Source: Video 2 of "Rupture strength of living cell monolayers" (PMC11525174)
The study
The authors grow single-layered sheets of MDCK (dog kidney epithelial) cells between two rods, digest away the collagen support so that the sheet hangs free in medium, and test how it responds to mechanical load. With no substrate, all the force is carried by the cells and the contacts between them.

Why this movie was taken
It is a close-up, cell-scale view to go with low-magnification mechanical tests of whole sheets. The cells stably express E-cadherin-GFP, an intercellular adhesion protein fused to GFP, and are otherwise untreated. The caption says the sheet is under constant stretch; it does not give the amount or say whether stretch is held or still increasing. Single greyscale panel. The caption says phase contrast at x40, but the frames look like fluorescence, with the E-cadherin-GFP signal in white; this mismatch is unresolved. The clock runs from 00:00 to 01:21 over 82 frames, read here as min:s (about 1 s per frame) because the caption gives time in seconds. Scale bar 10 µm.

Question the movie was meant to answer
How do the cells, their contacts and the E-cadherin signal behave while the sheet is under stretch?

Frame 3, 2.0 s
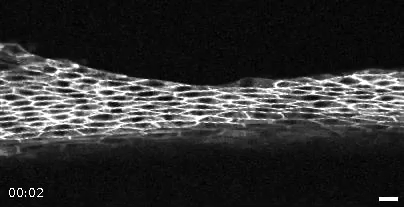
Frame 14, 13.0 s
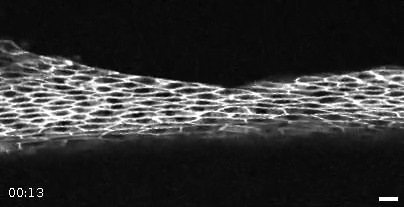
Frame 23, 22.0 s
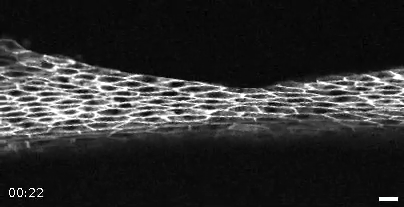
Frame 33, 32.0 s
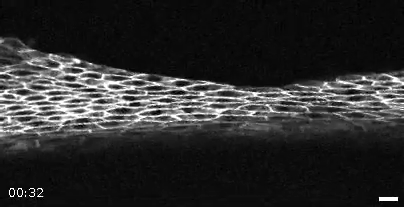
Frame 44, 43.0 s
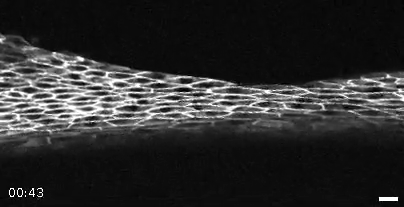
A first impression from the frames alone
The failure site was marked about 45 s early by a dim domed edge cell that flattened and vanished. Seen: at 2-6 s one faint, domed cell sits on the neck's upper margin. By 9-13 s it has flattened away, leaving a V. The V then broadens into an arc that stays coherent for tens of seconds, and the notch at 60-61 s opens on this same stretch of edge. Inference: loss or unloading of one edge cell turned an interior cell into a border cell and set the stress concentrator. The long pause suggests that the tear is arrested by each new edge cell until that cell is drawn out. Rolling of the edge out of focus is the main alternative. Established: edge flaws concentrate stress in stretched sheets. What may be new is a single-cell precursor with a long latent period.

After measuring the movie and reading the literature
Faint edge cell moved on before the tear
In one stretched cell sheet, a faint bulging cell on the rim was carried tens of micrometres along from where the sheet later tore, and the tear opened beside a cell that had first lain inside the rim, so the bulging cell is not shown to have marked the spot.

Two limits come first. This is one tear in one movie, and there is no depth information, so neither a single-cell precursor nor its cause can be tested here. No other movie opened (0 of 3) resolves cells.

The first reader proposed that a faint domed edge cell marked, 45 s ahead, where a stretched MDCK sheet would tear. The sequence is real: a dim dome about 18 um long on the upper rim in frames 3-8, a V at its left end from frame 9, an arc, then a notch at x 270-285 in frames 59-60.

Tracking changes its meaning. The right side is pulled steadily to the right. The vertex at the dome's right end moves from x 275 to about 387, and the flow track leaves the dome body 24-32 um from the notch. Flow and template agree to within 10 px on the vertex up to frame 50; on the dome body they differ by about 15 px, because the template slips past the edge. Interior rows rose 13 px (7 um) while the visible edge changed by 3 px or less at 4 of 5 columns; at the fifth it rose 7 px. At all five, rows ended at the edge. The cell beside the notch had been 10-12 px inside the edge at frame 3. That the neck rolls, tilts or slopes through the focal plane is an inference. Crowding of rows cannot be excluded. Folded margins in Videos 1, 7 and 11 give only weak support, since in two they are clearest after tearing.

Evidence for the first reader remains. The notch backtracks in x to the V apex, and edge points under the dome's tail flow forward to the notch's x. Local stretch also peaks there, in a noisy map. But the neck was already narrowest nearby at frame 3, so a tear there is expected. 'Arrest by each new edge cell' is not seen: no crack was open during the arc.

Extended Data Fig. 1c prints this sequence, dome included, without comment in the passages read. The paper already reports edge-started cracks, elongated edge cells and stop-start advance. Its dots link the cell under the dome to the notch; my tracks do not, and the salmon and magenta dots reverse order between t=0 and 10 s. I read those by eye, so this is a caution. Figs 2-6 and Extended Data Figs 3-10 were not opened.

Verdict: sequence seen; dome body not at the tear; precursor role not supported; low interest.

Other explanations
Not all exclusive.
1. First reader's version: losing one edge cell exposes an interior cell and seeds the tear, arrested cell by cell. For: V apex and the dome's tail end map to the notch's x. Against: dome body moves away; notch cell was not under it; dim rims travel along much of the right-hand margin; no crack is open during the arc, so arrest is not seen. ~12%.
2. The V apex, not the cell, is a true weak spot that strains locally. For: same material x; fan-like stretching in kymographs; local length-ratio peak. Against: the neck was already narrowest at x 211-220 in frame 3, so the coincidence is expected; one tear. ~25%.
3. Sloped sheet or focus change in z without rolling. For: refocus at both ends. Against only lateral stage drift: edge stays while rows cross it. ~25%; not separable here from rolling.
4. Crowding of rows at the edge instead of passage over it. For: row spacing shrinks a little. Against: rows end at the edge. ~15%.
5. Published marks right, mine wrong: the cell under the dome is the edge cell by the notch. For: dots in Extended Data Fig. 1c. Against: flow, template and pictures put it on the right flank by frame 20; salmon and magenta dots reverse order between t=0 and 10 s. Read by eye. ~15%.

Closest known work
Nearest paper opened: PMC11525174 (source; passages and three figures). Same sheet and tear, edge-initiated cracks, elongated edge cells, pauses in crack advance. It makes no precursor-cell claim in the passages read. What is left as new after it: only the one-movie tracking result that rows end at the visible margin and that the V apex shares the notch's x. PMC4043320 and PMC13370384: abstract openings only, from search hits; junction tension, and contact rupture in stretched MDCK islands; no edge precursor in what was shown. Curling of suspended sheets is recalled from memory; searches did not return such a paper, so it is a lead only.

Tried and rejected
Dome lost at the tear site: rejected, its vertex travels with the tissue. Dim rim unique to the tear site: rejected, dim rims of 5-6 px travel along much of the right-hand margin in frames 16-58. Low-magnification movies as replicates of the cell event: cannot resolve cells. Image-position comparison of V and notch alone: not valid, tissue moves up to ~110 px. Template tracks of dome body and the cell beneath at late frames: not trusted, they leave the visible edge; late positions rest on flow and on the vertex.

